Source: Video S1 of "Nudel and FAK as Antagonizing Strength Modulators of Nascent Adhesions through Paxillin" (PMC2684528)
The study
The authors use RNA interference, overexpression and live imaging in cultured human cells to ask what the protein Nudel does in cell adhesion and movement. The cells here are ECV304, which the paper describes as human bladder epithelial cells, grown sparsely.

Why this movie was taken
It is the control for the Nudel knockdown movie. The cell carries pTER-Luci-GFP (label "Luci"), a control RNAi plasmid that does not target Nudel and also makes GFP, so that transfected cells can be recognised. GFP only marks the transfected cell; it does not label a particular structure. The first and last frames are GFP fluorescence images (bright cell on dark ground). The frames between are not GFP images and are presumably transmitted light, though the caption does not say so; they may also show untransfected cells. Single panel, one frame every 2 min for 476 min, about 60 h after transfection. Scale bar 30 µm.

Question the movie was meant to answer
How do the shape, the edge and the position of a control cell behave over about 8 h?

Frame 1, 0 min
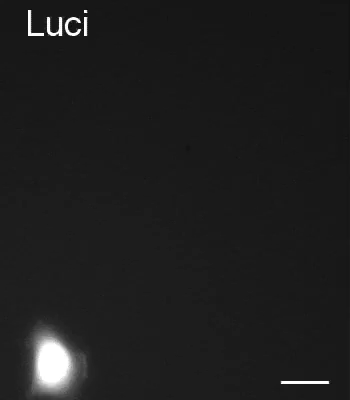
The system is a single ECV304 epithelial cell on a flat substrate, with enough free space to migrate. Such a cell normally crawls by polymerising actin, largely through Rac and Arp2/3, to push out a thin lamellipodium. New integrin adhesions anchor that sheet to the substrate, while myosin II contraction and adhesion turnover bring the cell body and rear along. Nudel, better known as a partner of Lis1 and dynein, is being tested for a role in this adhesion and protrusion. The control plasmid leaves Nudel untargeted, so this cell should show the ordinary behaviour against which the knockdown is judged.

At the start one cell glows with GFP, so it took up the plasmid. Free GFP fills the cytoplasm and usually the nucleus, so its signal roughly follows cell thickness: the saturated centre, about 18 by 23 µm, is the thick cell body, and the much dimmer margin is thinner, spread cytoplasm. A faint lobe on one flank is probably a flat lamella, which suggests that the cell is attached and unevenly spread, although glare blurs its true edge. One still image cannot show whether that lobe is advancing or which way the cell will travel. Untransfected neighbours, if present, would be invisible here.

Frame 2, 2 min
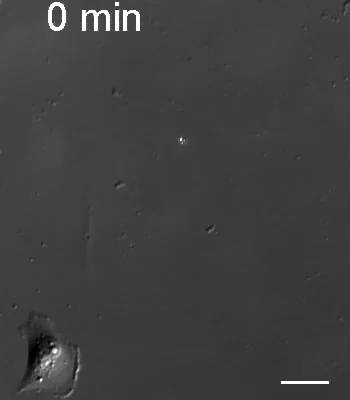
The GFP-positive cell is firmly spread and already has more than one active-looking margin. The movie's clock still reads 0 min, so this view adds anatomy rather than elapsed behaviour. The relief contrast, which looks like DIC, confirms that the faint lobe is a flat lamella: it reaches roughly 15 µm from the granular cell body and ends in a thickened, uneven rim, probably an actin-rich ruffle. A second thin sheet fans out at the upper end. Between that sheet and the pointed lower corner, the flank is smooth and concave, the shape expected where actomyosin tension pulls a non-protruding edge between adhesions.

The lobe seems to sit about 4 µm further back than in the GFP image, but a fixed speck on the substrate shifts equally, so this is image offset, not retraction. No neighbouring cell is evident nearby, so the cell has open substrate. Which lamella will lead remains undecided.

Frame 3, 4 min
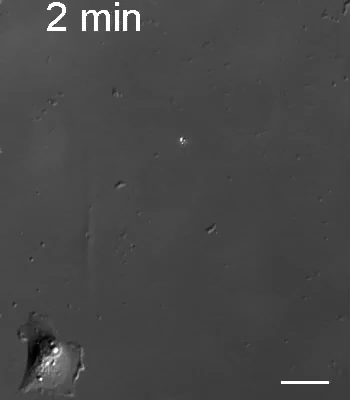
The cell is extending its broad side lamella while the cell body stays put, so protrusion is running ahead of translocation. Over the 2 min between these views (the clock now reads 2 min), parts of that margin advance about 2–3 µm while substrate specks hardly shift. Roughly 1 µm/min is a plausible rate for actin polymerisation pushing a membrane edge. The rim has also changed from a fairly continuous ridge to a jagged one, suggesting that protrusion and ruffling vary locally along it.

The upper sheet is active too: its outer corner has become a thicker, rounded lobe, probably a ruffle lifting or folding back, but its far edge gains little ground. The granules near the cell centre keep their places, and the concave flank persists, consistent with tension between anchored ends. The pointed lower corner may have shortened by about 1 µm, too little to call rear retraction. Both lamellae are still competing, and one interval cannot establish a direction of travel.

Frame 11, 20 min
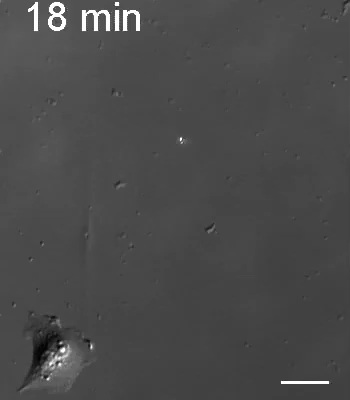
The cell is beginning to polarise: its protrusions converge on the side facing the upper sheet and side lamella, and the cell body has started to follow. The side lamella gains about 6 µm outward and a similar distance toward the upper sheet, making the notch between them shallower. Meanwhile, the upper sheet's outer lobe, still ruffling at first, withdraws from about 10 min on, and ruffles then appear on the sheet's opposite margin. The side lamella's lower corner also pulls in, so its protrusion is being redirected rather than simply enlarged. Rac-driven actin assembly is probably shifting along the edge. The compact, high-relief spot now on the rim is probably a folded ruffle, with thin lamella faintly visible beside it.

The granules of the cell body shift about 4–5 µm in the same direction, and the concave flank moves inward. The lower tip holds its place and is drawn into a narrow tail, so rear adhesions probably still resist actomyosin pull. Earlier the body was stationary; now it moves, but the rear has not released.

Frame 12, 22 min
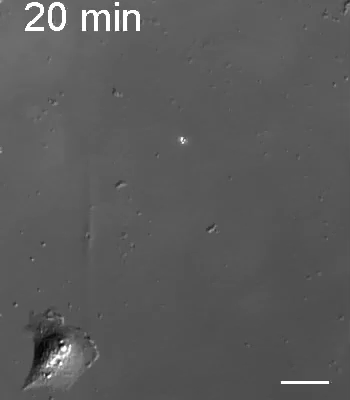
The cell is now advancing both protrusions while its rear begins to give way. The compact spot on the side lamella's rim has opened within 2 min into a beaded, curved ridge enclosing a smooth thin sheet, and the edge lies roughly 2 µm further out after allowing for image drift. The spot was therefore probably a local ruffle fold that flattened or spread along the margin as actin assembled there. The upper sheet's ruffling margin gains about 3–4 µm, faster than the roughly 1 µm/min seen earlier, perhaps because folded membrane unrolls as well as actin pushing it. That sheet's outer corner stays put, so the advance is local.

The granular cell body moves only about 1 µm, but the pointed tail tip draws in by about 2 µm. Rear adhesions, holding at the last note, have probably slipped or partly disassembled under myosin II pull. It is a small step, not yet full tail release.

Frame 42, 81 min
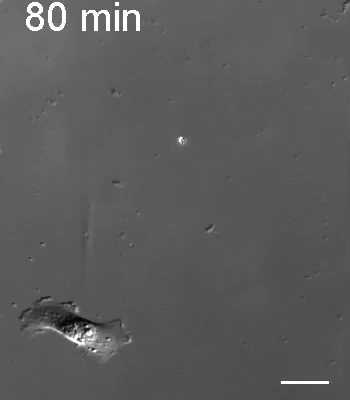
The cell has now released its old tail and drawn out into a bipolar shape, with ruffling lamellae pulling from opposite ends. The tail narrows to a thin strand at about 40 min and shortens by roughly 10 µm by 44 min. Its base then spreads for a few minutes into a small ruffled flap, and as the body moves off, the flap is drawn out by about 54 min into a second, slimmer tail. That one thins to a spike whose tip stays fixed until about 66 min; it is gone by 70 min, with a speck of material left behind. The rear thus lets go, grips again and lets go again, probably as myosin II pull outlasts one set of adhesions after another.

The side lamella advances about 20 µm over the hour, and the granular cell body follows by a similar distance, so translocation now keeps pace with that front. The upper sheet also regrows its outer corner and keeps ruffling, so the earlier reading that protrusion was converging on one side was premature. With the tail gone, the lower flank becomes smooth and concave, probably because actomyosin tension now runs between the two ends. The cell moves and sheds adhesions, but two fronts still compete.

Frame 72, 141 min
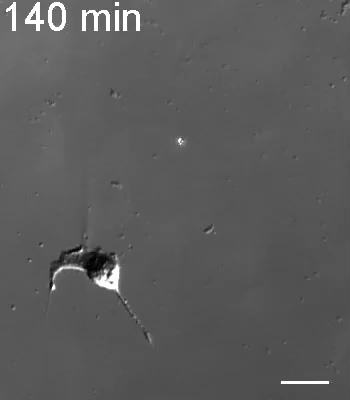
The cell settles its tug-of-war by giving the lead to neither end: a new front opens along the flank opposite the smooth concave edge, and both former fronts become tails. This corrects my expectation that one of the two ends would win. The more heavily ruffled end stops ruffling and collapses into a narrow tail by about 100 min, as an arc-shaped lamella spreads on the adjoining flank; Rac-driven actin assembly has probably relocated there.

The granular cell body follows, moving about 40 µm in the hour and speeding up from roughly 0.3 to 0.8 µm/min. Its stronger relief suggests that it is thicker and less spread, probably because actomyosin pulls against two anchored tails. The first tail holds until about 120 min, then its thick tip draws in by some 30 µm, leaving a fine retraction fibre. The other end narrows into a beaded strand about 37 µm long whose tip has hardly moved, so its adhesions still hold.

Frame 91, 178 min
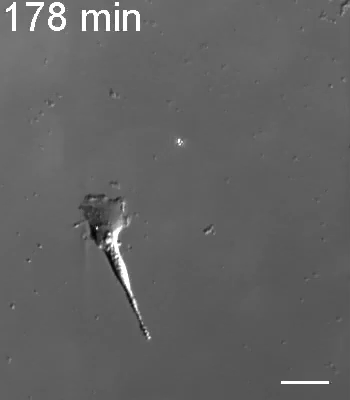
The cell has resolved into a single front and a single tail, and it is now stretching because its rear still holds. Its shorter tail, already partly drawn in, keeps a hooked tip until about 158 min. By 172 min the cell has absorbed it into the flank, leaving a short spike, so its last strong adhesions there have probably given way. The arc-shaped lamella meanwhile becomes a fan that ruffles around most of its rim and advances about 30 µm, near 0.8 µm/min, as expected if Rac-driven actin assembly is now concentrated there.

The granular cell body follows by about 20 µm, but the tip of the other tail barely moves. The compact body therefore lengthens into a cone, and its cytoplasm fills the base of what was a thin strand, making the cell roughly 95 µm long, up from about 70 µm. Persistent rear adhesions, probably under rising myosin II tension, are the likely restraint. Polarity is settled for now; rear release lags.

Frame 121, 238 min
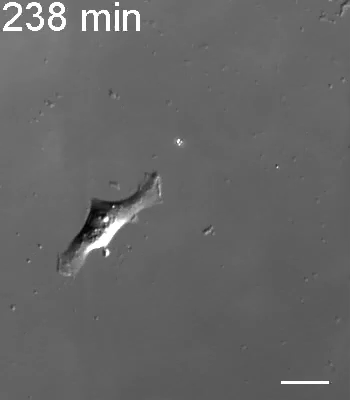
The cell loses its single front again: the fan splits into two lamellae that pull apart, nearly at right angles to the old tail. By 198 min ruffles have gathered at its two sides, and each side then extends by roughly 20 µm. The stretch between them stops ruffling and becomes a smooth, concave edge, so Rac-driven actin assembly has probably shifted from the middle to both ends. My claim that polarity was settled therefore held only briefly.

The cytoplasm that filled the tail's base flows back into the cell body by about 208 min, leaving a beaded strand about 50 µm long. Its tip moves only a few micrometres through 228 min, then draws in over the last 8 min. The strand's end gathers into a rounded knob that runs toward the body at about 7 µm/min at first and 4–5 µm/min by 238 min, dropping a small speck on the way. Sudden release followed by slowing suggests that the last adhesions failed and the strand's tension then ran down, probably helped by actomyosin contraction. The opposed lamellae probably loaded the strand, but now cancel each other: the granular body gains only about 13 µm in the hour.

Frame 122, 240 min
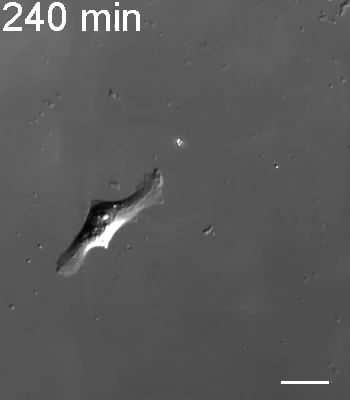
The cell finishes taking in its old tail while its two opposed lamellae stay in competition. The rounded knob on the flank, the remnant of the recoiled strand, is drawn about 4 µm inward and merges with the cell body within 2 min, leaving only a short point. That is slower than the strand's collapse, as expected if most of its tension had already been released and cortical actomyosin is now pulling in the leftover membrane and cytoplasm.

The two ends begin to differ. The lamella nearer the granular body narrows as its outer corners pull in by a few micrometres, and its straight side ruffle gives way to a slanted edge. The opposite lamella keeps an irregular, ruffling rim and gains about 1–2 µm. Actin assembly may be shifting toward that end, but the granules move 1 µm or less, so no leader has emerged, and a single interval could reflect ordinary ruffle fluctuation.

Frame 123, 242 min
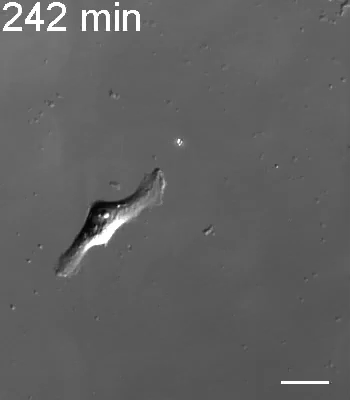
The cell keeps both ends protruding, and the one that seemed to be fading is active again. The lamella nearer the granular body loses its smooth, rounded outline: its tip squares off into a small ruffle and gains about 2 µm at one corner, while a thin, uneven fringe appears along its sides. The opposite lamella gathers its outer rim into a beaded ridge about 1–2 µm further out, although its lower corner does not advance. Actin assembly is therefore probably continuing at both ends, so the hint of a shift toward one of them looks like ordinary ruffle fluctuation.

Between them, the cell body absorbs more of the old tail. The point shrinks by about 1 µm into a fine spike, and the flank beside it smooths out, consistent with cortical actomyosin tension. The thin ledge on the opposite flank also rounds off. The granules move only about 1 µm away from the spike, so the opposed pulls still give little net travel.

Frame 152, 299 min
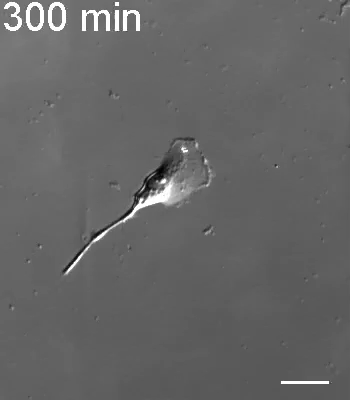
The cell breaks its deadlock: one lamella becomes the front and the other becomes the tail. By 252 min the end that had been nearer the granular body has lost its thin ruffled sheet and narrowed behind a thick tip, while the opposite end keeps ruffling and later widens into a fan. The shift hinted at 240 min, which I then dismissed as fluctuation, therefore did foreshadow the outcome. Actin assembly is probably now concentrated in the fan, whose margin has advanced about 25–30 µm.

The granular body follows by about 42 µm, accelerating from about 0.3 to 1 µm/min, as expected once the opposing pull fades. The tail tip creeps outward until about 262 min, then slips inward by only some 10 µm, so its adhesions yield slowly and the cell stretches to about 115 µm. After 290 min a bright particle ahead of the cell comes to lie within the fan, displaced about 5 µm rearward, perhaps carried by retrograde actin flow.

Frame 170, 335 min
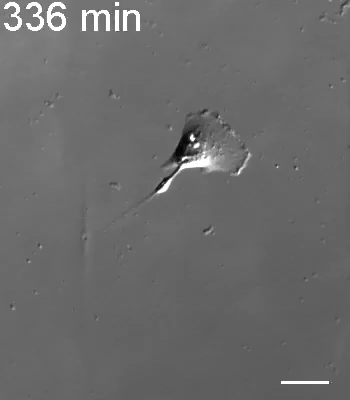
The cell releases its long tail while one front keeps the lead, so protrusion and rear detachment now act in the same direction. Rear adhesions hold until about 306 min and slip by about 8 µm by 312 min. The thick tail tip then retracts about 33 µm in 6 min and slows over the next 18 min. Failure of the last strong adhesions, followed by recoil and slower actomyosin contraction, would fit that time course. A fine retraction fibre about 40 µm long remains along the old path, so a few attachments apparently persist.

The granular body advances about 30 µm, perhaps slightly faster during the recoil, while the fan gains about 25 µm and broadens, with ruffles along most of its rim. The cell shortens to about 60 µm, excluding the fibre. The bright particle slips rearward by another 3–4 µm while the margin advances, as retrograde flow could cause. Then it travels forward with the body, which shows that it has left the substrate and is held by the cell, either on the surface or inside.

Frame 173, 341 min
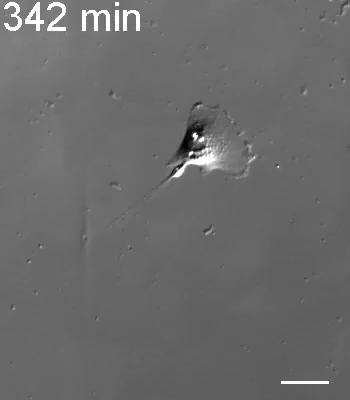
The cell pulls in its thick tail remnant faster than its body advances, so it is now shortening from the rear. The swollen tail end moves about 13 µm toward the body, speeding up from just under 2 to about 2.5 µm/min, while the cell's own granules advance about 5 µm. The earlier slowing was therefore temporary. Some residual rear attachments probably gave way, and actomyosin contraction then drew the cytoplasm in. The far end of the retraction fibre barely shifts, so the fibre lengthens to about 50 µm. It still seems to be anchored, but it is too thin to restrain the cell much. The bright particle advances only about 2 µm, lagging behind the granules beside it, so it does not move as a fixed part of the cell body.

The front keeps its lead but turns its growth toward one shoulder. That corner of the fan extends about 5–6 µm, while the opposite side gains little beyond a short, spike-like ruffle. The heavy ridge there thins and breaks up, probably as ruffles flatten or actin assembly shifts along the edge. Six minutes is too short to call this a turn.

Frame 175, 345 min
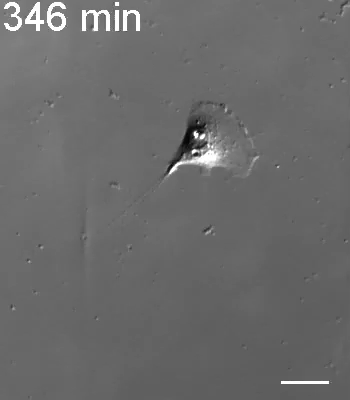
The cell stops shortening from the rear and smooths out the last of its swollen tail, while its front fills in. The tail end had been closing on the body at about 2.5 µm/min, but now makes no clear inward progress. Instead the swelling flattens and merges with the adjoining flank spike into a smooth cone. Its cytoplasm is probably draining into the body as cortical actomyosin tension straightens the contour. The far end of the fibre stays put, so it is still anchored and may help hold the cone taut.

The shoulder's heavy ruffle fades, and growth shifts to the neighbouring sector of the fan. That margin moves out about 3–5 µm in 4 min, making the front a more even arc, so the shoulder-directed growth noted earlier was not a turn. The lower flank draws in by about 2–3 µm around a small tab that stays in place, probably at a residual adhesion. The granular body moves only about 2 µm.

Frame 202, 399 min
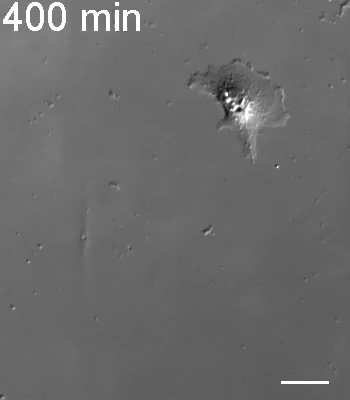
The cell replaces its old tail with a new one made from part of its own front. The rear cone is absorbed by about 354 min, so the earlier halt in shortening was only a pause, and the anchored fibre is no longer visible by 374 min. The small tab on the lower flank keeps its place until about 382 min while the body pulls away. It draws out into a thin, knob-ended strand, which supports a residual adhesion there, and then collapses into the flank by 390 min.

The fan's lower corner stops advancing by about 364 min and also stays in place, narrowing into a tapered tail whose tip slips only about 8 µm by 400 min. Actin assembly has probably faded there while adhesions persisted.

The leading margin advances about 26 µm, and the granular body about 29 µm, at a fairly steady 0.5 µm/min. From about 382 min the front breaks into ruffling lobes that diverge to either side, so it may be about to split again.

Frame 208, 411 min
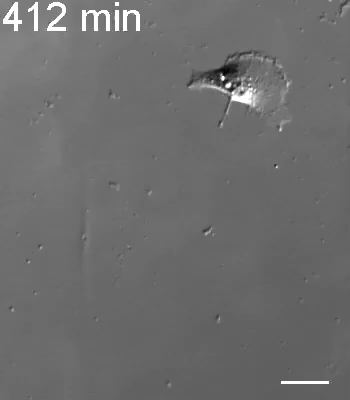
The cell drops the tail it had made from its own front, and the front re-forms as one broad arc instead of splitting. The tail's tip slips by about 10 µm over the first 4 min while the tail thins, then its last 17 µm or so collapses within 2 min. Again, weakening adhesions probably failed abruptly and the tensed tail recoiled. By the end the rear is a taut, concave edge.

The granular body moves about 10 µm, averaging 0.8 µm/min, whereas the top of the front gains only about 5 µm. The notch between its ruffling lobes fills with lamella, so my expectation of another split was wrong. The lobe on the far side of the body stops ruffling and tapers to a point that stays in place, as if actin assembly faded there while adhesions held.

The short spike on the rear flank also keeps its tip nearly fixed. As the body leaves, it stretches into a knob-ended strand about 20 µm long, indicating a surviving adhesion.

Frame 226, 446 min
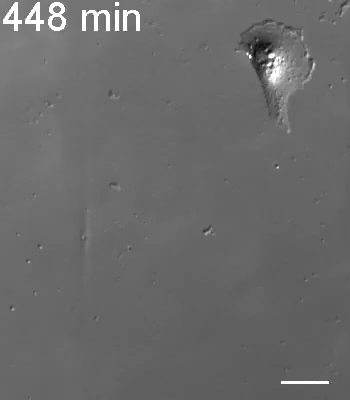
The cell lets go of its two old rear attachments and makes another tail from a trailing corner of its front, so it again has one front and one tail. The knob-ended strand loses most of its length, roughly 15 µm, between 418 and 424 min. The tapered lobe thins and slips about 6 µm in that time, then collapses by 430 min. Failing adhesions and recoil under actomyosin tension would fit both, and the near-coincidence suggests that the advancing body loaded them together.

The lower corner of the front hardly moves as the body leaves. It draws out into a broad, granular wedge, probably because actin assembly faded there while adhesions held, as in the earlier tail made from the front. Where the lobe collapsed, spiky, thin protrusions appear by 436 min and join the ruffling arc, so a retracted flank can protrude again within minutes. The bright particle picked up from the substrate, carried among the granules until now, comes to lie at the rim of this flank as the body moves on past it.

The granular body advances about 32 µm, near 0.9 µm/min, while the upper margin gains about 19 µm.

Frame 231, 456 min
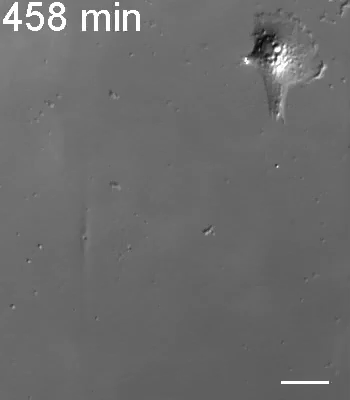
The cell narrows its protrusion to the side facing away from the tail, while its rear slips stepwise and grips again. The tail tip draws in by about 5–6 µm during the first 6 min of this 10 min interval, then almost stops. The wedge also slims and ends in a few short spikes, so weaker rear adhesions probably yielded to myosin II pull while others still hold.

The flank that had resumed protruding loses its spiky lobe within about 4 min, so that recovery was short-lived. As it draws in, the bright particle that the cell picked up from the substrate at about 292 min emerges beyond the cell outline. It stays nearly fixed while the body moves past, and ends up on a short stalk. The cell had carried it roughly 75 µm, and now seems to be leaving it at the rear. The stalk is probably membrane still bound to the particle, which suggests attachment at the surface rather than full uptake.

The granular body advances about 5–6 µm, slowing from 0.9 to roughly 0.5 µm/min. The upper margin gains about 5 µm as a thin, beaded sheet. The shoulder opposite the particle extends about 7 µm and thickens into a heavy ruffle, where actin assembly is probably strongest.

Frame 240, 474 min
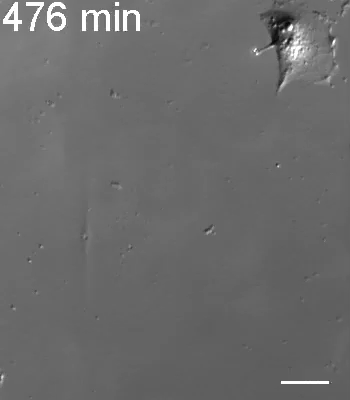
The cell speeds up as its tail slides behind it instead of snapping free, so the rear grip I described last time was brief. The tail tip draws in by about 17 µm in 18 min, roughly 1 µm/min, and the wedge loses its end spikes and narrows to a single point. Rear adhesions are probably now turning over about as fast as myosin II pulls, unlike the earlier abrupt releases.

The granular body moves about 15 µm, back up to about 0.8 µm/min. The bright particle beside it is towed rather than carried: it creeps only about 3 µm at first, then slips about 5 µm between 470 and 474 min. Its stalk stretches to about 12 µm, so the particle is still bound to the cell, probably by a membrane tether, while something else, such as its own grip on the substrate, holds it back.

The margin opposite the particle advances about 12 µm. Its heavy ruffle breaks up, re-forms as a long ridge, then becomes beaded, so actin assembly probably fluctuates along that edge. Its lower corner stops advancing by about 470 min. The upper margin reaches the edge of the view, so its advance cannot be measured.

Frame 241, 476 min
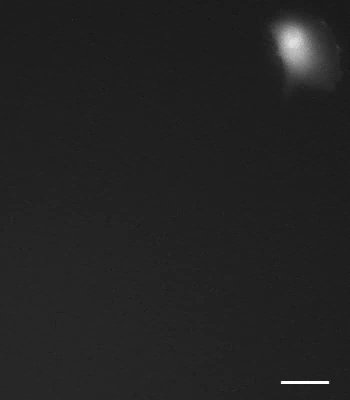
The same cell that migrated throughout the movie still carries GFP, so the behaviour followed here belongs to a control-plasmid cell. The last relief view already read 476 min, so this image adds anatomy, not measurable movement. The apparent 3–5 µm shift of the tail and front corner resembles the offset between image types seen at the start.

GFP is strongest over the granular body, as expected for thicker cytoplasm, and weak in the broad lamella and tapered tail. The particle and its stalk give no detectable signal. That fits a particle that came from the substrate, held by a tether too thin to contain much cytoplasm, although a faint strand could still escape detection.

Over about 8 h this control cell kept protruding, repeatedly changed its front, and released successive tails. Its body moved about 250 µm net, roughly 0.5 µm/min, along a path of about 290 µm, roughly 0.6 µm/min. That is the baseline for the knockdown; it does not by itself show what Nudel does.

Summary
This cell crawls by coupling a protruding front to a contracting, adhesive rear, and the two are often out of step. Rac-driven actin assembly probably pushes the lamellae, while integrin adhesions and myosin II probably set when the rear lets go; none of these molecules was imaged. The cell began with two active lamellae. It released its first tail by 44 min, drew out a second from the same flank and lost that by 70 min. By 141 min it had opened a new front along a flank and turned both former ends into tails. From about 198 min this front split, and the old tail retracted between 230 and 240 min. The opposed lamellae slowed the body until one became the tail, by about 252–299 min. That tail recoiled after 312 min, and the cell then advanced behind a broad fan. It made two further tails from parts of its own front (by 400 and 446 min). The first collapsed by about 406 min; the second was still sliding forward near the end. The front also picked up a substrate particle at about 292 min, and the cell carried it roughly 75 µm before it trailed from the rear on a stalk.

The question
The movie answers clearly for this one cell. Its shape alternates between bipolar (80, 242 min) and fan with tail (400 min). Its edge ruffles throughout, but the active region moves, and quiet edges become concave or turn into tails. The cell body travels about 250 µm between the GFP images at 0 and 476 min, about 0.5 µm/min net: about 0.4 µm/min in the first half and 0.7 µm/min in the second. For control cells in general the answer is only partial: this is a single cell, and the front reaches the edge of the view late on. In the companion knockdown movie, the two GFP-positive cells shift only about 13 and 38 µm net in 576 min. That contrast fits a role for Nudel in migration, but two cells against one cannot establish it.

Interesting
1. The body keeps a general course although the front keeps changing: its path, sampled every 10–20 min, is about 290 µm for 250 µm net, with a turn at about 80–140 min and a detour while the front was splitting. A longer-lived internal axis or an external bias could explain this, or chance. Confidence is high for the path, low for the cause. Test: track many isolated cells with centrosome and Rac markers.

2. Former fronts become tails, which release either quickly (33 µm in 6 min after 312 min; the last 17 µm within 2 min by 406 min) or by sliding (456–474 min). Adhesions may outlast actin assembly, with their strength and tension setting the mode. Confidence is high for the behaviour, moderate for the mechanism. Test: image paxillin with traction forces, and inhibit myosin II mildly.

3. The substrate particle moved inward on the advancing fan at about 0.7 µm/min from 292 to about 308 min, rode with the body, then emerged at a rear flank by about 454 min on a stalk up to 12 µm long. Its inward speed lies within the range reported for retrograde flow in other spreading cells, 0.5–7 µm/min in the lamellipodium and 0.05–2.5 µm/min in the lamellum (PMC2535565), and beads bound to the lamellipodium move at the speed of its actin (PMC5299216). The particle probably bound the cell surface, was swept back, and was left behind on a membrane tether. Confidence is high for the particle's path, moderate for coupling to actin flow, and uptake now looks less likely. Test: use coated beads with actin and membrane markers and confocal sections.

